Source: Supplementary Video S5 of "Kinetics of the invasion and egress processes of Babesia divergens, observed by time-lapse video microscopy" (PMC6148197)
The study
The authors film live Babesia divergens (Bd Rouen 1986 strain), a parasite that multiplies inside red blood cells, in asynchronous cultures of human A+ erythrocytes, to describe and time how parasites enter and leave their host cells.

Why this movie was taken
It is an example of one intraerythrocytic stage, the tetrad or Maltese Cross (four attached sister cells), in an infected erythrocyte; no drug or genetic treatment is applied. Red is PKH26, a lipid dye labelling the erythrocyte plasma membrane; green is MitoTracker Green, labelling parasite mitochondria; grey is bright field. The single panel overlays these channels. Cells are in suspension at 37 °C and 5% CO2, imaged on a confocal microscope with a 63x oil objective. One frame every 0.753 s, 36 frames, clock printed in seconds from 0.000 to 26.355 s. No scale bar; uninfected erythrocytes average about 8 µm across.

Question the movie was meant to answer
How do the tetrad's parasites and the host erythrocyte, including its membrane and shape, behave over time?

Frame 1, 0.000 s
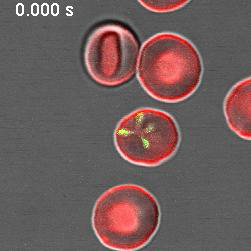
Human red cells have no mitochondria, so the MitoTracker signal here comes from Babesia divergens living inside one erythrocyte. The parasite feeds on its host and divides by budding: a single cell becomes an attached pair, and in some cells both sisters of a pair stay attached and divide together, giving the tetrad, or Maltese Cross (PMC7565898). In other work, B. divergens has no parasitophorous vacuole membrane around it (PMC12872469), so the sisters lie almost directly in host cytoplasm, enclosed by the erythrocyte membrane that they must eventually breach to leave. The movie asks whether a tetrad moves and whether its host keeps its shape and membrane over about 26 s.

The tetrad is already formed: four mitochondrial signals, several of them tapering, point toward a common centre, as expected of sisters still joined at one end. The parasites sit off-centre, one with its mitochondrion almost against the host membrane; the dimmest probably lies outside the focal plane. The host's PKH26 rim is continuous, so there is no sign of egress, but its outline is slightly oval and uneven and it lacks the clear central dimple seen in most neighbours. Those uninfected cells are mostly smooth discs, and one has a slit-like, stomatocyte-like centre, so shape varies without infection too.

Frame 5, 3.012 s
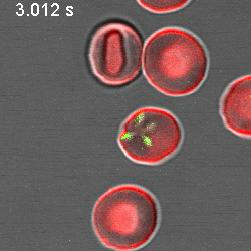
The tetrad is not rigidly still: one sister is shifting against the host's edge, and the red cell membrane is bending locally beside it. After little change at first, the mitochondrion nearest the rim swings along the membrane and tilts inward, more than the whole host drifts. The other three signals move less, and all four keep their cross-like arrangement, so the sisters probably remain joined while the group turns or flexes slightly.

Next to the shifting sister, the host outline flattens and then, by 3.012 s, folds into a small notch, leaving a blunt bulge around that parasite. Nearby uninfected cells drift without forming a comparable notch. The parasite is probably pushing or tugging on the flexible membrane and its spectrin skeleton with its actin–myosin motor: in other work, B. divergens in cytochalasin D, which blocks actin, no longer causes such local deformation (PMC12872469). Passive membrane buckling or tilting of the host could still contribute. The PKH26 rim can still be followed around the bulge and no parasite is outside, so this is deformation, not egress.

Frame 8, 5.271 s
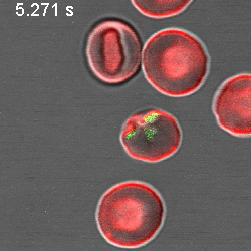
The tetrad is now rearranging, and the host membrane is folding deeply inward between two of the sisters. The notch becomes an infolding by 3.765 s and persists. Then, within the last 0.75 s, it shifts and widens into a crumpled cleft as the sister on its far side swings along the rim, its MitoTracker signal lengthening and brightening. The two inner mitochondria now overlap in one patch. The tetrad has probably turned or flexed in depth, since fusion or loss of a sister would be unlikely this fast.

The infolding points toward the tetrad's centre, so the sisters may be pulling on membrane they touch, not only pushing outward; contact or adhesion there is a guess. The PKH26 haze across the host interior falls by more than half while a neighbour's stays steady, and the host's projected area has dropped by roughly a seventh since the start. Its upper and lower surfaces are therefore probably moving apart as the cell thickens, though host tilting may contribute. The bright-field interior is as dark as before, so haemoglobin still seems to be inside. The PKH26 signal follows the fold and all visible parasite signal stays inside, so the host is strongly bent, with no sign of rupture.

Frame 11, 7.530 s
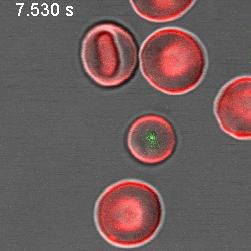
The host erythrocyte contracts while still folded, then smooths into a small sphere-like cell that is probably already losing haemoglobin. Most of the fall in its projected area has happened by 6.024 s, when the cleft is still deep; the cleft has opened out to a low peak by 6.777 s and is gone within the next 0.75 s. The cell is now about 5.9 µm across if its neighbours average 8 µm, while those neighbours keep their shape. Drawing a disc into a thicker sphere should darken it in bright field, yet its interior lightens roughly halfway toward the surrounding medium by 7.530 s while neighbours stay dark. In other work, B. divergens host cells ruffle, narrow and round as they become permeable, and permeabilisation is thought to cause the rounding (PMC12872469). This movie shows only that the two coincide.

The sisters gather as the host rounds: the mitochondrion on one side of the cleft fades first, then two remain side by side, and finally one dim central patch. They are probably stacked in depth and partly out of focus. The smoothing shows the folds were reversible, which weakens the idea of sisters firmly holding the membrane. The PKH26 rim is closed and no parasite is outside, so egress is not visible.

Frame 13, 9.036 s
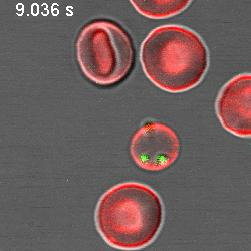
The tetrad has come apart, and one sister appears to be starting to leave a host that is already leaking. At 8.283 s one mitochondrion is already bright beside the rim, with a fainter trace near the centre. Within the next 0.75 s two separate mitochondria lie against that side, and at the opposite pole a parasite body straddles the membrane, about half of it outside. PKH26 and MitoTracker overlap there, as expected of a parasite crossing or pushing out the membrane. The fourth sister shows no clear mitochondrial signal; a small pale body beside one of the pair could be it.

The host stays rounded but shifts nearly 1 µm away from the emerging parasite, more than its neighbours drift, perhaps recoiling from the parasite's thrust or from escaping fluid. Its bright-field interior is now most of the way to the brightness of the medium and its halo is weakening, while neighbours stay dark, so a focus change is a poor explanation and haemoglobin loss a good one. Rounding and permeabilisation therefore come before this exit, the order also reported for B. divergens in other work, where serine protease inhibitors and blocks on cGMP and calcium signalling reduce egress (PMC12872469). This movie cannot show those molecules.

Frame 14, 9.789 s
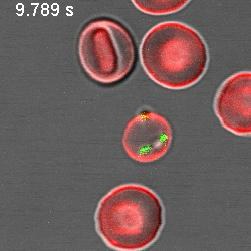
Two sisters are moving the same way inside the rounded host while the third stays lodged at the membrane, so egress has begun but no parasite is free. Both slide along the inner face of the membrane, but unequally, through about 30° and 55°, and the gap between their mitochondria widens from about 2 to 2.7 µm. They are therefore not a rigid pair, although a loose link is possible. A pale body now visible between them may be the fourth sister out of focus. The parasite at the opposite pole shifts much less, and slightly the other way, so host rotation alone cannot explain the movement; motility or stirred cytoplasm could.

The host moves about 1.5 µm, now toward the emerging parasite, which weakens my recoil idea; that parasite may be tugging it, or fluid may be carrying it. The PKH26 rim keeps its size and roundness. The bright-field interior is now almost as light as the medium while neighbours stay dark and keep their halos, so most of the haemoglobin has probably gone before any sister is out.

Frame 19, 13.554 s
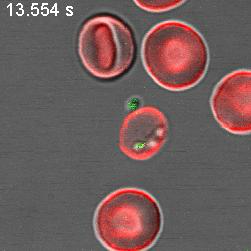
One sister has now left the host and stays beside its outer surface. Its mitochondrion moves from within the PKH26 rim to outside it by 10.542 s, with PKH26 overlap at its base fading by 12.801 s. The rim appears closed behind it, so the membrane probably stretched around a small opening or resealed; a hole outside this optical plane remains possible.

A second sister apparently crosses the host on its own, from the inner face to beneath the exit site and then to the opposite flank, at roughly 2–3 µm/s. Its changes of direction fit active motility, though internal flow could contribute. In other work, B. divergens becomes motile when a leaky host exposes it to outside calcium (PMC12872469), which would fit movement this vigorous following the leak. By 12.801 s its signal is missing from the flank, so it probably left focus or joined the remaining signal; escape is not visible.

The host's interior matches the medium in bright field by about 11.3 s and stays that way, while neighbours remain dark, so it is now essentially a ghost, and softer and slightly oval. The pale bodies could be out-of-focus sisters or residual material; until 12.048 s one pale body and three mitochondria together would make four.

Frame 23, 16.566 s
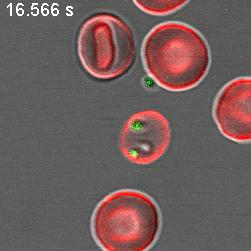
The freed sister leaves the spent host and reaches an uninfected erythrocyte, a possible next host. It separates by 14.307 s, travels about 3 µm, and touches the neighbour's edge by 16.566 s. The neighbour moves little and does not indent, so this is contact, not invasion. Babesia generally attaches through surface receptors before forming a tight junction, but this encounter could be chance: a parasite this small can drift that far by Brownian motion in 3 s.

Inside the ghost-like host, a mitochondrion appears at 15.060 s where a pale body had pressed against the rim, then crosses to the opposite flank at almost 2 µm/s. So at least one pale body was probably an out-of-focus sister. The other mitochondrion ends against the membrane beside a remaining pale body, perhaps the fourth sister. Haemoglobin loss would thin the interior and ease such movement, so diffusion may explain some motion I credited to motility. The PKH26 rim remains closed, and no further exit is visible.

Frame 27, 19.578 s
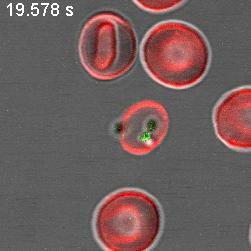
The freed sister abandons the uninfected erythrocyte and returns to its old host. A gap opens by 17.319 s, the parasite touches the ghost's outer surface by 18.825 s, and it then moves about 3 µm around to the next flank within 0.75 s. At 18.072 s, on the way back, a narrow end trails behind it, as expected of a polarised, tapering merozoite. The neighbour is left smooth, so contact there did not lead to invasion. A net displacement near 7 µm in 3 s, with a peak near 3.7 µm/s while neighbouring cells drift far less, makes my Brownian explanation unlikely; active motility is more plausible, though local flow remains possible. A free merozoite in another film of this study averaged 2.4 µm/s.

At 17.319 s three mitochondrial signals lie inside the host, so with the free parasite all four sisters are accounted for and only one has left. Two mitochondria then shift toward the opposite flank, while a pale body beside them is probably the third sister out of focus.

The host, which had become rounder again by 18.825 s, stretches back into an oval by 19.578 s, perhaps through parasite forces on a softened membrane or through tilting. Its PKH26 rim stays closed, with no second exit visible.

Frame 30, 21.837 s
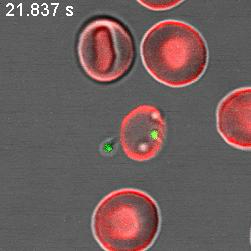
Three sisters remain inside the spent host, pressing and shuffling along its membrane, while the freed one slides about 2 µm along the outer surface, then slows and draws off. By 21.837 s it sits just clear of the rim, with a short dark projection pointing back at the ghost. This is more likely its tapered trailing end than a tether, since a similar narrow end trailed behind it at 18.072 s while pointing away from the ghost. Either way, its contacts so far have been weak and reversible.

Inside, one mitochondrion overlaps PKH26 at the far flank at 20.331 s, and two lie against that flank at 21.084 s. The rim there looks faint and uneven but is traceable, and it is no dimmer than the same flank of an intact neighbour, so there is no evidence of a breach. The sisters are pressing close to the membrane, with no exit visible. By 21.837 s one of these signals is gone and a pale body lies about 1 µm along the rim, so the pale bodies are more likely out-of-focus sisters than residual material. Changing dimple signal in the neighbours indicates a focus shift, which could contribute. The ghost remains oval, suggesting it has not recovered its earlier roundness.

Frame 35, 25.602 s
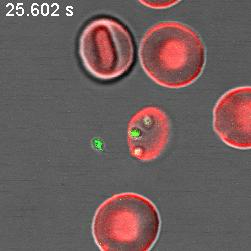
The freed sister drifts clear of its spent host, while the three still inside keep shifting and now crowd the flank nearest it. The free parasite's distance from the rim roughly doubles, partly because the ghost moves the other way. Its dark projection is out of view at 23.343 s and reappears at 24.096 s no longer pointing at the ghost, without visibly dragging the membrane, so it is a tapered end that turns with the parasite, not a tether. At 24.849 s the parasite becomes a pale body with almost no MitoTracker signal, then brightens again, strong support for reading the internal pale bodies as out-of-focus sisters.

Inside, the bright mitochondrion apparently crosses the ghost at 2–3 µm/s by 24.096 s, then settles against the opposite flank, although two sisters exchanging focus could look similar. By 25.602 s all three carry MitoTracker signal, and the lowest overlaps PKH26 in the rim. The host narrows slightly and is flattened along that side, perhaps from parasite pressure or tilting. The rim stays closed there and is about as bright as the same flank of an intact neighbour, so the overlap alone does not mean a second exit is starting.

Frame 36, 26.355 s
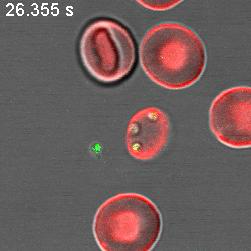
The three remaining sisters stay inside the spent host, and the movie ends with only one of four having left. All three shift about 0.5–0.8 µm the same way around the inner membrane: the two on the flank nearest the free parasite move along it, and the third reaches the rim at one end of the oval. The host's outline hardly travels and its long axis turns by only about 5°, too little to carry them that far, so swirling of its thinned contents or separate motility fits better than the ghost simply rotating. The middle sister loses nearly all its MitoTracker signal and becomes a pale body, again a change in focus.

The lowest sister draws slightly inward, but the flank it pressed against stays flattened, so the shape does not depend on that one sister's push. The PKH26 rim is closed, and the ghost stays oval and pale-edged. The freed sister moves only about 0.5 µm and touches no cell. No reinvasion is seen, and whether the others later escape is unknown.

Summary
Babesia divergens multiplies inside human erythrocytes, and its daughters must cross the host membrane to infect other cells. MitoTracker shows four sisters in a cross at 0 s, probably joined at one end, within a continuous PKH26 rim. From about 3 s the sisters shift while the host membrane notches, then folds deeply by 5.3 s. The host narrows while still folded, mostly by 6.0 s, and by 7.5 s the folds vanish and it is a sphere-like cell about 5.9 µm across. Its bright-field interior begins to lighten at that moment and matches the medium by about 11.3 s while neighbours stay dark, so haemoglobin is probably leaking before any parasite leaves. The cross breaks up: by 9.0 s one sister straddles the membrane, and by 10.5 s its mitochondrion is outside. The sisters still inside become more mobile. The freed parasite touches an uninfected erythrocyte at 16.6 s, leaves it, contacts its old host at 18.8 s and moves around its surface, then drifts away. Three sisters remain inside the oval, ghost-like host at 26.4 s. No invasion is seen.

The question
The movie answers partly. It shows clearly that this tetrad is not static: its cross shape is present at 0 s, reorganised by 5.3 s and lost by 9.0 s, after which one sister exits (9.0–10.5 s), detaches by 14.3 s, and three stay inside. It also shows the host folding (3.0–6.0 s), narrowing and rounding (complete by 7.5 s), emptying (7.5–11.3 s) and becoming oval (from about 13.6 s), while its PKH26 rim stays closed in the imaged plane. It cannot show what drives the bending, when the sisters' physical links break, or where a pore opens. In other work, blocking B. divergens actin stops local deformation and escape but not permeabilisation (PMC12872469), which favours parasite motility for the folding. Focus and tilt changes hide some parasites, and this is one cell without later follow-up.

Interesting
The host rounds and starts to empty in the same second or so, about 1.5 s before a sister is seen crossing. This fits permeabilisation causing the rounding, as proposed for B. divergens (PMC12872469). I am confident of the order and fairly confident that the lightening is haemoglobin loss, because a cell thickening into a sphere should darken. Whether leak or skeletal change comes first is unresolved; faster volume imaging with a small fluorescent dextran and a spectrin reporter would test it.

One sister leaves and three remain for about 16 s after that exit in a host that looks emptied, still moving. Permeabilisation therefore does not guarantee parasite escape. In another tetrad filmed in the same study, further merozoites followed the first, so the three may simply be late. I am confident of the partial exit up to the end of the movie; longer filming, with and without an actin inhibitor, would show whether they are trapped.

The freed sister contacts a healthy erythrocyte, then returns to its old host at up to about 3.7 µm/s, its narrow end trailing for part of the way. It may attach weakly before committing, or be unfit to invade. The contacts look real, and the speed favours active motility over drift, but choice is speculative and flow possible. Actin inhibitors, enzymatic receptor removal and tracking of many freed parasites would distinguish these.

